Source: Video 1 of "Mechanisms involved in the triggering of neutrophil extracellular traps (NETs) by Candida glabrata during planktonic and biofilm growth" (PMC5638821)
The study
The authors co-culture neutrophils purified from human blood with C. glabrata, a fungal pathogen that grows only as small yeast (about 1–4 µm), either as free (planktonic) cells or as biofilm, and study how the neutrophils respond.

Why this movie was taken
It shows the early part of the co-culture. Neutrophils were pre-labelled with Calcein AM (green, a live-cell stain) and added to unlabelled planktonic C. glabrata, seen in brightfield (grey), in a 384-well plate. No inhibitor is mentioned, and no dead-cell or DNA dye is listed for this movie. Single panel, brightfield and green overlaid, 20x objective, no scale bar or clock visible in the supplied frames. Imaging began after 30 min of co-culture, one image per minute, played at 5 frames per second. The legend says 1 h of imaging, but the methods say 30 min and the file has 31 frames, so it probably covers about 30–60 min. The strain is not stated for this movie.

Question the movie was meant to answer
How do neutrophils and yeast behave towards each other during this early period?

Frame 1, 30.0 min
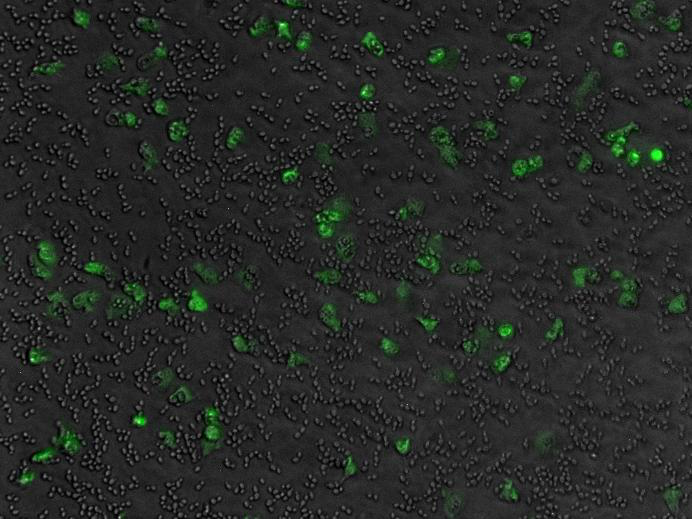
Human neutrophils are hunting a yeast small enough to swallow whole, and after 30 min together many already look engaged. Neutrophils normally recognise fungal wall sugars and any opsonins through receptors such as CR3, push actin-driven protrusions around the particle, and seal it in a phagosome, where oxidants and granule enzymes attack it. C. glabrata makes no hyphae, so it cannot pierce a phagocyte from within, though in macrophages it can survive and multiply until the cell bursts (PMC3316538), slowly, over 2–3 days (PMC12977481). Calcein is trapped in the cytosol after esterases cleave it, so its signal reports neutrophils with active esterases and intact membranes.

Here the yeast outnumber the neutrophils by roughly 30 to 1 and lie singly, in budding-type pairs or in loose clusters. Most neutrophils are irregular or elongated, as expected of adherent, crawling cells, and several hold round, calcein-poor spots about the size of a yeast. These are probably phagosomes with yeast inside, although nuclear lobes, vacuoles or yeast lying above or below the cell could look similar. Dim neutrophils may be spread thin, less loaded or leaking dye. One compact, intensely labelled sphere has no visible protrusions and is probably a rounded, unspread neutrophil. The coming frames can test whether neutrophils seek, capture and keep yeast, and whether they stay intact.

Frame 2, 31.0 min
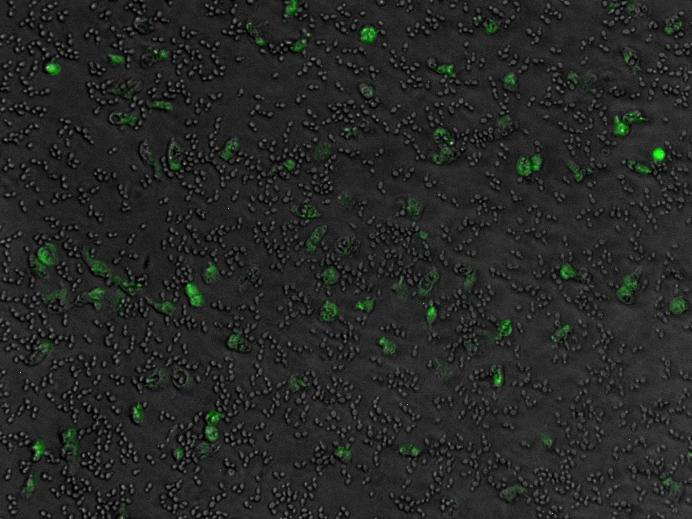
The neutrophils are crawling quickly among yeast that only jostle locally. In one minute a typical neutrophil has shifted by about half a body length, and roughly a quarter by a whole one or more, while the field as a whole does not shift, so flow in the well cannot explain it. This is probably amoeboid migration, with actin pushing the front and myosin pulling up the rear, and in other work neutrophils crawl at about 10 µm/min or more. Individual yeast, which have no motility of their own, turn or slide by up to about a cell width, yet their clusters stay recognisably in place.

Near the bright sphere, a compact neutrophil seems to have become an elongated one, its tip close to yeast, and the neighbouring group has rearranged. The central knot has also loosened, though one-minute gaps make identities uncertain. The sphere hardly moves, as expected of an unspread cell.

One mottled neutrophil stays put with yeast-sized bodies in its outline, probably swallowed yeast, but I cannot see an uptake event. Calcein signal falls by about half across the whole field at once, while the number of neutrophils stays near 80. So uniform a step is most likely a change in imaging between the two frames, not dye leakage or death.

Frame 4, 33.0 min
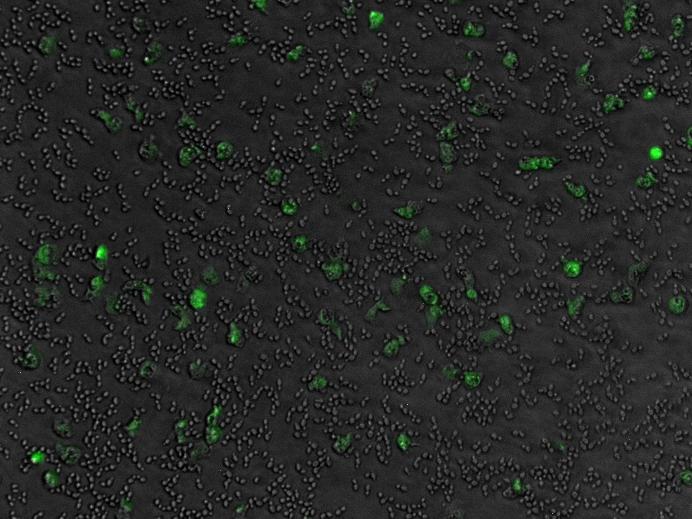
The neutrophils keep searching and handling yeast with fast cycles of stretching and rounding, and they touch each other without staying together. In the right half of the field, a touching pair of neutrophils opens out into a lobed, drawn-out chain. Closer to the bright sphere, a second pair draws together and then seems to part. Neutrophils elsewhere can recruit each other with chemoattractants such as LTB4, but these brief contacts could also be chance encounters between crowded, motile cells.

The elongated neutrophil beside the sphere moves a short way and becomes ragged, with several yeast-sized, calcein-poor spots. Another nearby cell compacts, then lengthens with similar spots. These are probably phagosomes carried by still-mobile cells, though no uptake is resolved. Yeast keep jostling within clusters that hold their places, and none are visibly cleared.

Some neutrophils look brighter as they round up, as expected when the same dye is packed into a thicker cell. Across the field, the signal now stays level, so the drop between the first two frames is not the start of a progressive loss of dye. The sphere remains compact and calcein-rich.

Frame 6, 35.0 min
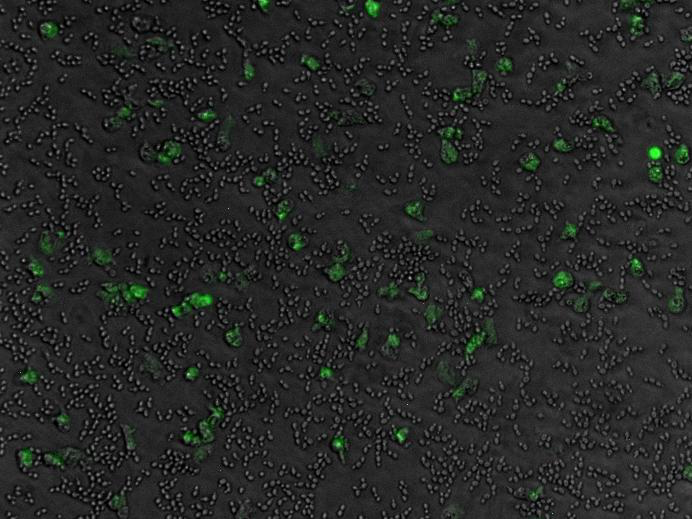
Neutrophil contacts now vary in how long they last. The lobed chain in the right half resolves into two separate neutrophils that move apart, while in the lower left two groups gather and still touch at 35 min. One group closes around several yeast-sized bodies. Shared attraction to the yeast or to neutrophil-derived LTB4 could hold them, but so could crowding, and I cannot tell whether those yeast are inside the cells or trapped between them.

In the same area, a compact, calcein-rich neutrophil seems to lengthen, then spread and dim within two minutes, again suggesting that shape strongly affects the signal.

The ragged neutrophil near the sphere crawls up and compacts beside it, still mottled, with yeast at the edge facing the sphere. The sphere stays smooth and almost still, with no sign of swallowed yeast, although its strong signal could hide them. Nearby yeast jostle about as much as they did earlier, perhaps nudged by passing neutrophils or by local fluid movement.

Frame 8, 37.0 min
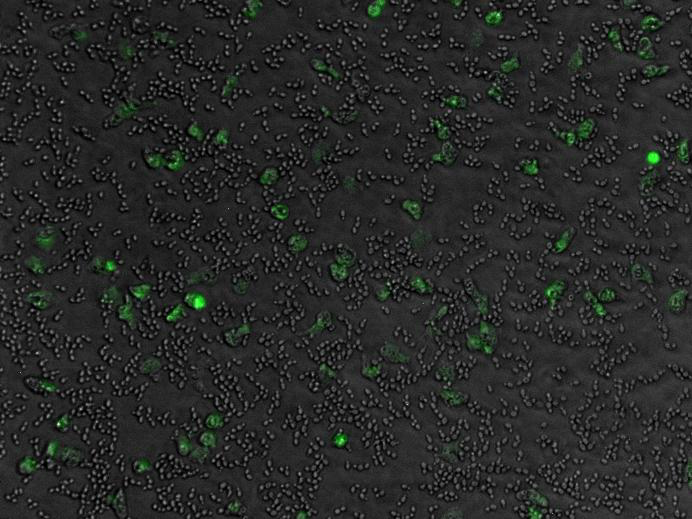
The neutrophils keep alternating between gathering and dispersing while carrying probable yeast cargo. To the left of the bright sphere, two neutrophils beside a yeast cluster close their gap over two consecutive minutes and touch at 37 min. Such steady approach fits attraction to a shared cue, either from the yeast or LTB4 from one of the neutrophils, but a single pair could still meet by chance. In the lower left, one of the earlier groups now resolves into separate rounded neutrophils that remain neighbours.

The mottled neutrophil beside the sphere first stretches sideways, then flattens into a dim, ragged sheet with yeast-sized bodies in its outline, and its calcein signal falls by more than half by 37 min. Because the change takes only two minutes and the remaining calcein is patchy, respreading is more likely than lysis, although a partial leak cannot be excluded. Farther down, a round neutrophil compacts and brightens, then spreads and dims, which supports that reading.

The sphere stays unspread, and its small drift may be passive, since nearby yeast shift too. Yeast are becoming denser, with about a tenth more on the substrate than at 31 min, so the neutrophils are not visibly holding their number down.

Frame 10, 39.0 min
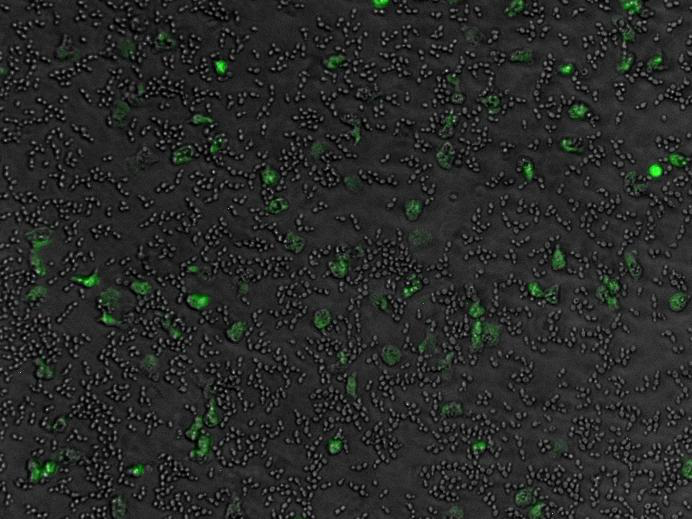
The neutrophils keep making and breaking contacts on a scale of minutes, so touching here does not mean stable clustering. The pair left of the bright sphere presses together at 38 min, then separates by 39 min with yeast still nearby. This weakens my suggestion that a shared cue was drawing them together, although such a signal could be brief. In the lower left, the separate rounded neighbours gather again and lengthen into a chain.

The ragged neutrophil beside the sphere stays thin and dim: it broadens at 38 min with only a slight gain in signal, then spreads into two dim, probably connected lobes around yeast-sized bodies by 39 min. Its calcein remains well below what it held at 35 min, so thinning and partial leakage both remain possible. Another neutrophil near the parted pair lengthens with yeast-like bodies at one end, consistent with cargo carried during shape change.

The sphere shifts by about its own diameter while remaining smooth. It is probably loosely attached and displaced passively, not crawling. Free yeast continue to thicken on the substrate.

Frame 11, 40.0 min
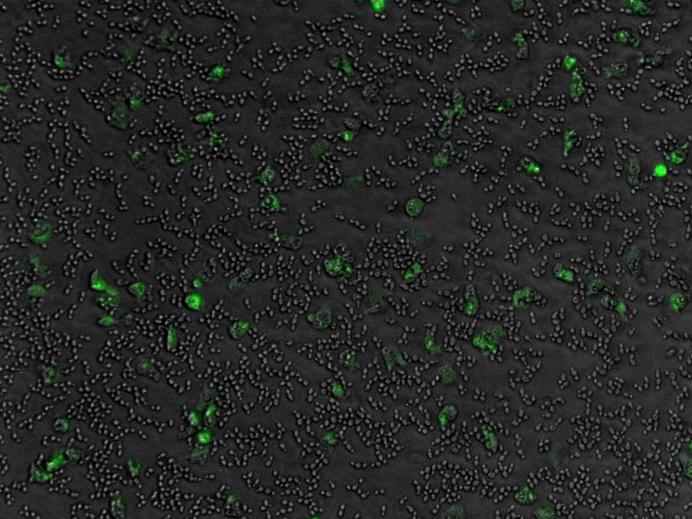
The dim neutrophil beside the bright sphere now looks like one living, yeast-laden cell. Its two ragged lobes draw together into a single elongated body, and weak calcein forms a mesh around several yeast-sized spots. The mesh is probably thin cytoplasm squeezed between phagosomes, though nuclear lobes or vacuoles could add to it. Reorganising as a unit within a minute fits an active actin-myosin cortex better than lysis, even though its calcein stays low. On the sphere's other side, a neutrophil rounds up and shows a thin process, possibly a trailing tail or a neighbour's edge.

Contacts still turn over quickly: the tight group in the lower right opens into separate cells, and a chain in the lower left resolves into rounded neighbours. Left of the sphere, a curved neutrophil with yeast in its hollow straightens, with yeast-like bodies at one tip. The curve could have been a phagocytic cup, but I cannot see it close. Free yeast are still gaining ground, now about a sixth more numerous than at 31 min.

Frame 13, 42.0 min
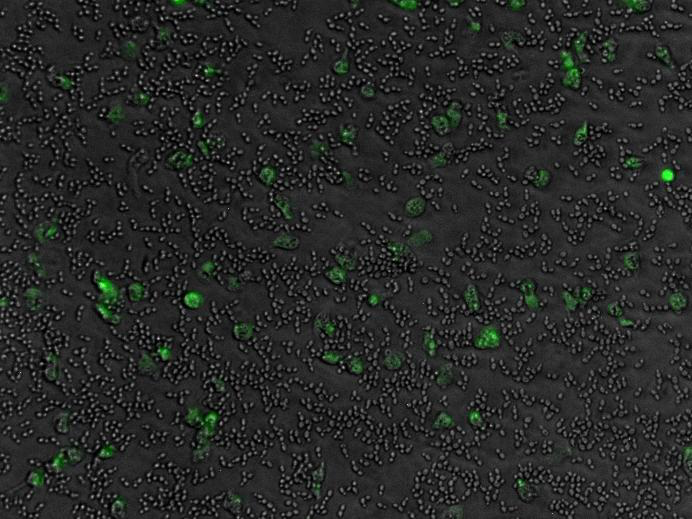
The neutrophils keep reshaping and swapping partners, but more of them now stay put from one minute to the next. In the right half, one neutrophil crawls up to the end of a short chain within a minute. By 42 min it seems to touch the nearest member while the rest have separated. This exchange fits independently motile cells better than a stable swarm, though a brief shared cue could still steer them.

The dim neutrophil beside the bright sphere is faintest at 41 min, then becomes small, compact and about twice as rich in calcein at 42 min. If it is the same cell, this argues for reversible spreading over lysis, because leaked dye would not return; even so, it regains only part of what it held at 35 min. Its yeast-like spots are now harder to see, but the change in thickness could hide them, so this does not show cargo loss.

A rounded, mottled neutrophil near the middle of the field barely moves over both minutes. It may be pausing to process yeast, but internal cargo is unconfirmed. In the lower right, another neutrophil or tight group pulls in from an irregular outline to a compact, mottled body. Free yeast are about a quarter more numerous than at 31 min.

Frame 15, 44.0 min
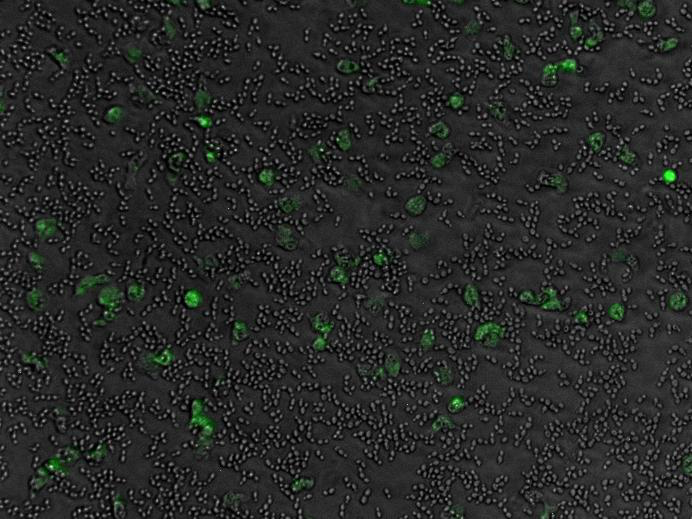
The neutrophils keep working the yeast while a subset stays parked, and some contacts still last only about a minute. In the lower right, two neutrophils meet at 43 min and have parted by 44 min. Beside the dense central yeast cluster, a ragged neutrophil compacts, then shifts into the cluster's edge and turns mottled. This fits attraction to yeast and perhaps uptake, but no phagosome closure is resolved.

The compact mottled body I was unsure of now looks like at least two overlapping neutrophils: it separates into calcein-rich and dim halves, then the richer part curves around the dimmer one.

The neutrophil beside the bright sphere spreads again into a dim mesh around yeast-sized spots, so it probably kept its cargo while compact. Above the cluster, a pale neutrophil stays in place and stays dim, with no clear loss beyond the usual minute-to-minute variation once a brighter neighbour has moved off. It could be thin, out of focus or already short of dye. Free yeast keep accumulating.

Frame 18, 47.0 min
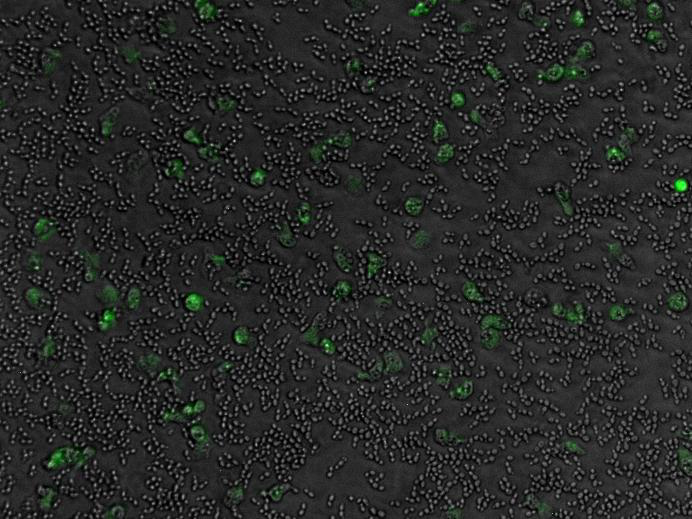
The neutrophils keep handling yeast as polarised, flexible cells, and two now carry so little calcein that membrane damage becomes worth watching for. Left of the bright sphere, one neutrophil has yeast-like bodies at one end and smooth, calcein-filled cytoplasm at the other. It compacts at 46 min, then stretches toward a different yeast group by 47 min. The loaded end barely moves while the other swings round, perhaps a new actin-driven front with cargo held behind, though a tail could look similar.

Nearer the sphere, two neutrophils meet and stay in contact through 47 min, one compacting beside a thin, dim partner.

Below, a chain separates; where one member sat, a nearly calcein-free cluster of yeast-like bodies remains at 46 and 47 min. This could be a leaking, yeast-packed neutrophil, a very thin one, or free yeast left behind. Another ragged, pale cell farther up still changes shape, which favours thinning there. Yeast on the substrate are now about a third more numerous than at 31 min, so uptake is not keeping pace with their arrival or growth.

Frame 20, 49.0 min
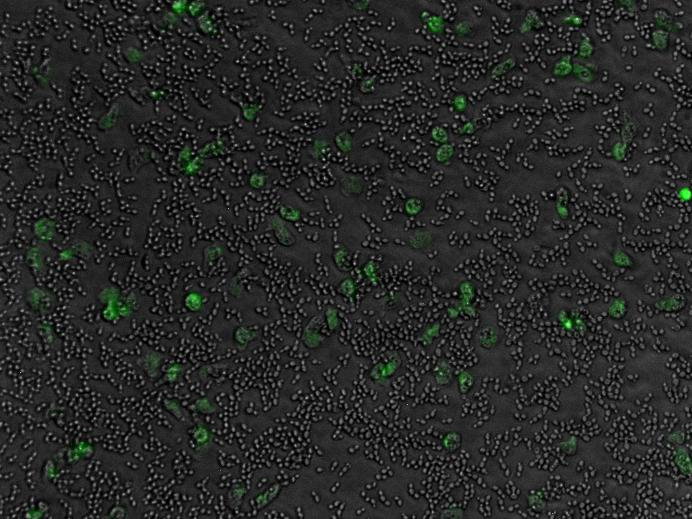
The neutrophils' calcein is rising and falling with shape, which strengthens the case that most dim cells are spread, not lysed. Left of the bright sphere, a half-pale neutrophil draws into a wedge at 48 min and a compact, more evenly labelled body by 49 min. Near the middle of the field, a neutrophil briefly becomes almost as round and intense as the sphere; a dim, spread cell occupies that spot a minute later, although crowding makes its identity uncertain.

The cargo-bearing neutrophil compacts, then stretches again along nearly the same axis, with yeast-like bodies in the same end. This suggests retained polarity and cargo, with actomyosin contraction probably driving the cycle.

Nearer the sphere, the paired neutrophils remain connected as the pale partner lengthens away; a single cell with a thin tail is also possible. In the lower left, three neighbours close into a tight group, with no evidence yet of sustained swarming. The nearly calcein-free cluster is now hard to distinguish from free yeast, so its fate stays unresolved. The neutrophils as a group have slowed to steps roughly two-thirds as long as in the first minutes, while yeast crowd in around them.

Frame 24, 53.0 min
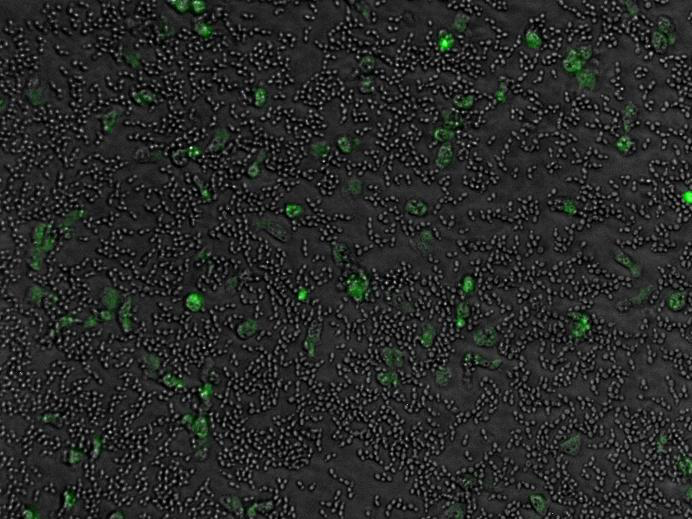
The neutrophils are holding some contacts for several minutes, but these have not grown into a lasting swarm. In the upper right, a group stays close throughout this interval, while the tight lower-left group holds for about three minutes and has opened into dim, separate cells by 53 min. A local signal such as LTB4 could prolong contact, but so could shared yeast or crowding.

Near the sphere, the calcein-rich neutrophil becomes mottled with yeast-sized spots. Its pale neighbour reshapes separately and narrows to a strand with a small, more calcein-rich end by 53 min. This favours two touching cells over one with a tail, though a stretched single cell remains possible.

The cargo-bearing neutrophil now rounds up beside its yeast cluster and stays there, perhaps pausing to process cargo, before shrinking in outline at 53 min. Below the sphere, the wedge-shaped cell steadily draws out a tail, while a nearby cell or pair stretches until its calcein nearly disappears, so thinning and leakage cannot be separated there. By contrast, a round neutrophil parked in the left half keeps its place, outline and calcein almost unchanged, so bleaching is not what dims the others. Free yeast are now over half as many again as at 31 min.

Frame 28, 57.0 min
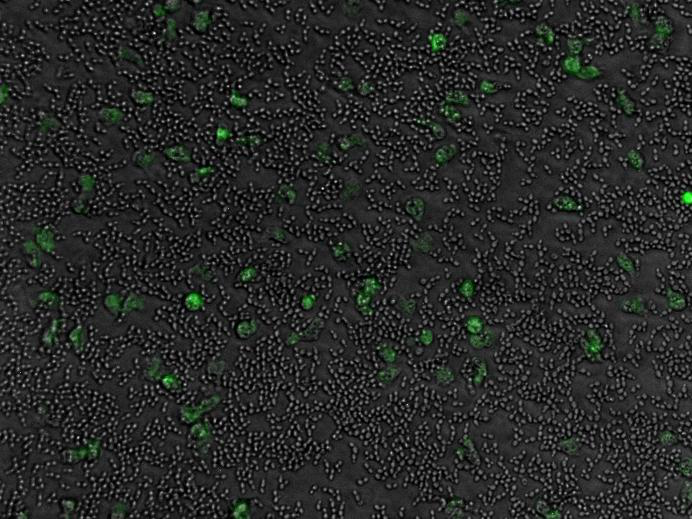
The neutrophils are cycling between spread and compact shapes, and one stationary cell gives good evidence that this reverses the calcein loss. Left of the dense central yeast cluster, a small, intensely labelled neutrophil flattens and dims by 54 min, then rounds up and regains much of its signal at nearly the same place by 57 min. Leaked dye would not return. Farther up, the nearly calcein-free, stretched cell draws into a smaller, somewhat richer body, favouring thinning there too. Two pale neutrophils near mid-field stay put and dim throughout, so slow leakage remains possible in those.

At the cluster's edge, a mottled mass opens into two lobes at 54 min that stay joined while rearranging around yeast-sized spots, probably two neutrophils sharing a feeding site. The upper-right group also persists, whereas another group nearer mid-field pulls apart. Contacts therefore range from brief to sustained, without growing into a swarm.

Yeast increase by about a tenth in these four minutes alone. The added yeast lie beside existing ones, where budding would put them, not scattered in bare areas as random settling would; but the pace is fast for budding, so yeast rolling into clusters may contribute.

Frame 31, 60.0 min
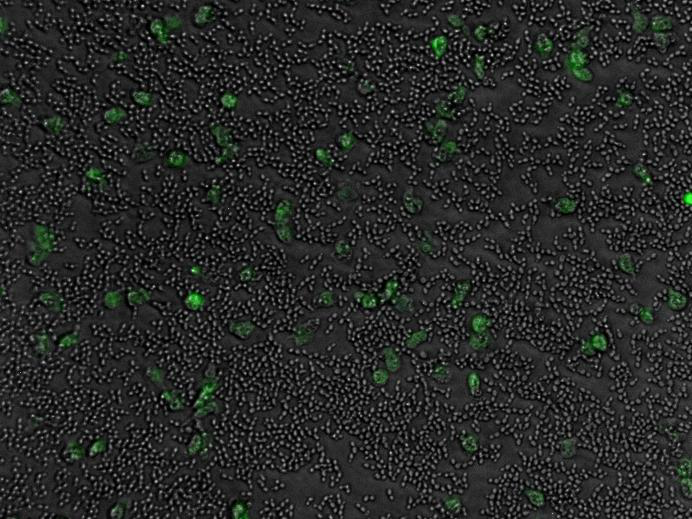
The neutrophils end the hour slower but still reshaping and apparently carrying yeast, with no clear lysis and no swarm. About a third now hardly move from one minute to the next, against roughly one in eight early on; crowding by yeast, cargo or firmer adhesion could each slow them. Left of mid-field, one neutrophil still advances by small steps toward a dim neighbour that barely moves, and they touch by 60 min. This fits one-sided attraction, perhaps to LTB4 or the neighbour's yeast, but chance remains possible for one pair.

The small, intense neutrophil left of the dense central yeast cluster stays round at 58 min, then spreads and dims by 59 min, repeating its earlier cycle. Above mid-field, two dim cells instead compact and regain calcein. One pale stationary neutrophil develops a richer core, which favours thinning; the other fades further in the last two minutes, so it is the best candidate for leakage.

At the cluster's edge, the two-lobed mass separates into mottled cells, supporting two neutrophils sharing a feeding site. Free yeast are now nearly twice as numerous as at 30 min: neutrophils have probably swallowed some, but they have not contained the rise, and this movie shows neither clearance nor killing.

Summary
Human neutrophils crawl among *C. glabrata* yeast by repeated stretching and rounding, probably driven by actin and myosin, and appear to swallow and carry them. At 30 min many neutrophils already hold yeast-sized, calcein-poor spots, so engagement began before filming. At first a typical neutrophil moves about half a body length per minute, but the population slows steadily: typical steps fall by roughly 40%, and the share that hardly moves rises from about one in eight to one in three. Yeast, having no motility of their own, only jostle locally. Neutrophil contacts last from about a minute to several minutes (33–60 min), without building a lasting swarm. Calcein drops by about half across the whole field between the first two frames, probably an imaging change, then stays level, with about 80 labelled neutrophils throughout. Within single cells it falls on flattening and returns on rounding up, as near the bright sphere (partly, 42 min) and beside the dense yeast cluster (57 min). Most later dimming is therefore probably reversible spreading, though slow leakage remains possible in a few pale cells. Meanwhile yeast on the substrate nearly double, and the neutrophils are not visibly containing that rise.

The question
The movie answers this partly. Neutrophils actively contact, handle and probably engulf yeast, and stay calcein-positive while slowing down; frames at 31, 40, 47 and 49 min show the handling best. In the companion movie with cytochalasin D, which blocks actin assembly, neutrophils stay round and nearly still, which supports actin-driven movement here. Yeast show no visible escape or hyphae, and their density rises in every quarter of the field. The approach at 58–60 min could reflect attraction, but directed chemotaxis is unproven. No uptake event is resolved from start to closure, and internal yeast are not separated from overlying ones. Without yeast-viability or dead-cell dyes, or a yeast-free control, the movie cannot show killing, neutrophil death, or that yeast provoke the movement.

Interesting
First, yeast rise about 1.9-fold, at a pace that doubles them in about 29 min by the stated clock. The rise is clear; its cause is not. It accelerates, and new yeast lie beside existing ones and not in bare areas, which fits budding better than late settling, and bud growth can be seen in the cytochalasin D movie. But *C. glabrata* usually needs about an hour to double. If the 31 frames really spanned the hour given in the legend, growth would be ordinary and neutrophil speeds half as high; yeast rolling into clusters could also add. Yeast numbers stay nearly level in the 2.5–3 h movie, so this pace does not last. Check the timestamps and track bud lineages, with a yeast-only well.

Second, neutrophils slow as the yeast thicken, some while seeming to carry several yeast, sometimes at one end (47–49 min). The slowing is clear; whether cargo, crowding or adhesion causes it is a guess, and loaded cells could still carry live yeast around. Vary yeast number, add yeast-sized beads, and use fluorescent yeast with an outside-only wall stain, a viability reporter and confocal imaging.

Third, the intense sphere stays smooth and unspread while drifting to the field's edge. It may be an unactivated, poorly adherent or early apoptotic neutrophil. Its lack of spreading is clear; its state is a guess. Annexin V, a DNA dye, and CD11b and CD62L staining would help.

